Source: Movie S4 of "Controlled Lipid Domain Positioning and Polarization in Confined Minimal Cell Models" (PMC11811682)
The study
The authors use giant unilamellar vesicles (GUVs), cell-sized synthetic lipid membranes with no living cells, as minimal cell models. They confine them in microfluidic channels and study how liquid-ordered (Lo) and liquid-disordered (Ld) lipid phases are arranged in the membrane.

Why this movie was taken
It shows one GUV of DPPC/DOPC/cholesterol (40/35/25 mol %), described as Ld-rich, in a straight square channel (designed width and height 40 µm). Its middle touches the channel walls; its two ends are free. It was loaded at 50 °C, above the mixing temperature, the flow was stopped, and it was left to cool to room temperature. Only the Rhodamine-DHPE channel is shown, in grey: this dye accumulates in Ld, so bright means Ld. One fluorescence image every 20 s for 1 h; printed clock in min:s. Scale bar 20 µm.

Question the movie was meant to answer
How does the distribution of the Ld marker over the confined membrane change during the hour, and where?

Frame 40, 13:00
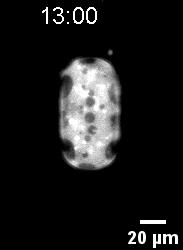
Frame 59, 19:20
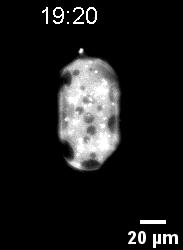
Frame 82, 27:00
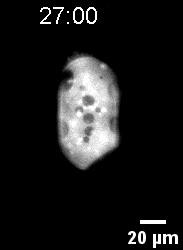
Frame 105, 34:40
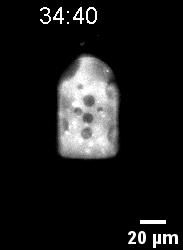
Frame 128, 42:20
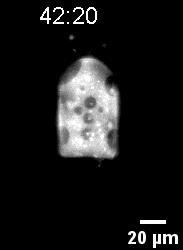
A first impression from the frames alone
Half-capped state persists for nearly 15 min, then flips to a full Lo cap within 40 s without a visible trigger. Seen: an oblique Ld edge appears at 19:20, lengthens at 20:20 and by 26:20, is unchanged at 34:00, bows outward at 34:20 and is a straight line across the channel at 34:40. No domain is seen to join it at the flip. Inference: off-axis Lo may be metastable until its area passes a geometric threshold, after which a ring around the capsule is the shorter boundary. An unseen fusion on the far face is the main alternative. The other end repeats the oblique-edge-then-flip sequence about 21 min later.

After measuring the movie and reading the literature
Final cap step looks like two patches merging
One end of the vesicle seems to wait half-capped for about 14 minutes and then snap to a full cap, but the second colour channel shows ordered membrane on both sides of that end beforehand, so the snap is most likely two patches merging.

What could not be tested comes first: no 3D imaging, no frames faster than 20 s, and no measure of true Lo area or boundary length. The cause of the flip is therefore inferred.

In a phase-separating vesicle, small ordered (Lo) patches merge because merging shortens their boundary. The first reader, with only the disordered-phase channel, saw one end apparently half covered by Lo for nearly 15 minutes, then fully covered within 40 s with nothing joining it, and proposed that one off-axis patch flips at a geometric threshold.

The timing is right. The oblique edge appears at frame 59, reaches its lasting form near 62, bows at 104 and is straight at 105. It is that end's largest step after frame 50, with no mid-body step. The tip does not move and no frames repeat.

The description of the waiting state is not right. In rhodamine alone, Lo on the rim is dark on dark. Movie S3 adds NBD for the same vesicle, and both ends (2 of 2) carry Lo on both sides before they flip. At the upper end two arcs meet at a narrow red notch in frames 165-168, gone at 169. At the lower end the gap left of the apex rises in NBD from 118-129 to 185-196 between frames 103 and 104, and rhodamine falls from 100-110 to 17-19. The left half also rearranged during the wait, most sharply at frame 80.

One measurement goes against this reading. After frame 80 the lower-left arc differs little from the gap (NBD 133-146 versus 118-129 at frame 103), so Lo and Ld overlap in projection there. The separation is clear at only 1 of 2 ends, and a single tilted patch with a retracting tongue keeps about 10%.

The best reading is ordinary coalescence of patches on the same free end, about 83%. A threshold flip of one patch is about 5%. Cooling is unlikely, at 23-24 C. This is claimed for one vesicle. Among independent straight-channel vesicles, 1 of 2 shows a similar but much shorter sequence, with its partner patch out of focus.

The nearest known paper is the source itself. It already says minority domains fuse first at the corners and then into one domain per tip, and Figure 2C shows this vesicle before and after. Only the timing is left as new.

A possible link between the ends has little support: 1 of 4 lower-end steps coincides with an upper-end step.

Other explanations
1) Single off-axis Lo patch flips at a threshold area (first reader), about 5%. For: fast change after a long static right edge. Against: NBD-bright membrane on both sides and left-half rearrangement during the wait. No threshold area could be measured. 2) Extra far-face patch joins at the flip, about 13%. For: one face hidden; abrupt unexplained left change at frame 80. Still coalescence. 3) After frame 80 the two sides were already one tilted patch joined on the far face, and an Ld tongue on the near face retracted at 104, about 10%. For: weak contrast between lower-left arc and gap in frames 80-103. Against: a tongue would have to persist 8 min, whereas fused shapes elsewhere straighten within a few frames; the upper end shows two arcs. 4) Focus, drift, repeated frames or display, under 1%: outline fixed, both channels change, no mid-body step, no repeats. 5) Cooling, about 1%: Figure 2C gives 24 C at 21:20 and 23 C at 40:00.

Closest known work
PMC11811682 (source, opened) is nearest: same vesicle, same mechanism of fusion at the free regions to one cap; it gives no dwell or step timing. What is left as new is only that timing. PMC10784401 (passages opened): review stating that growth and coalescence of small domains was confirmed in giant vesicles; unconfined. PMC10608175 (search abstract only): theory of a barrier to Lo domain fusion, with peptides; could bear on the wait, untested here. PMC10214452 (search abstract only): line-actants hinder coalescence; none is present here.

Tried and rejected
First S3 crops missed the left half of the vesicle; recropped in checks. Automatic upper-end geometry failed in many frames; remeasured with fixed geometry. Summed NBD at the lower end rises 7% at the flip (5497 to 5907) but drifts 4929 to 5497 over frames 98-103, so conservation of Lo area is untestable. True 3D area and boundary length not measurable. The rhodamine arc mean of a check gave a small apex-to-left difference in some frames before the flip (30 versus 25 at frame 100), which weakens the two-patch reading at the lower end. Searches in checks found no separate report of confined end-cap completion.

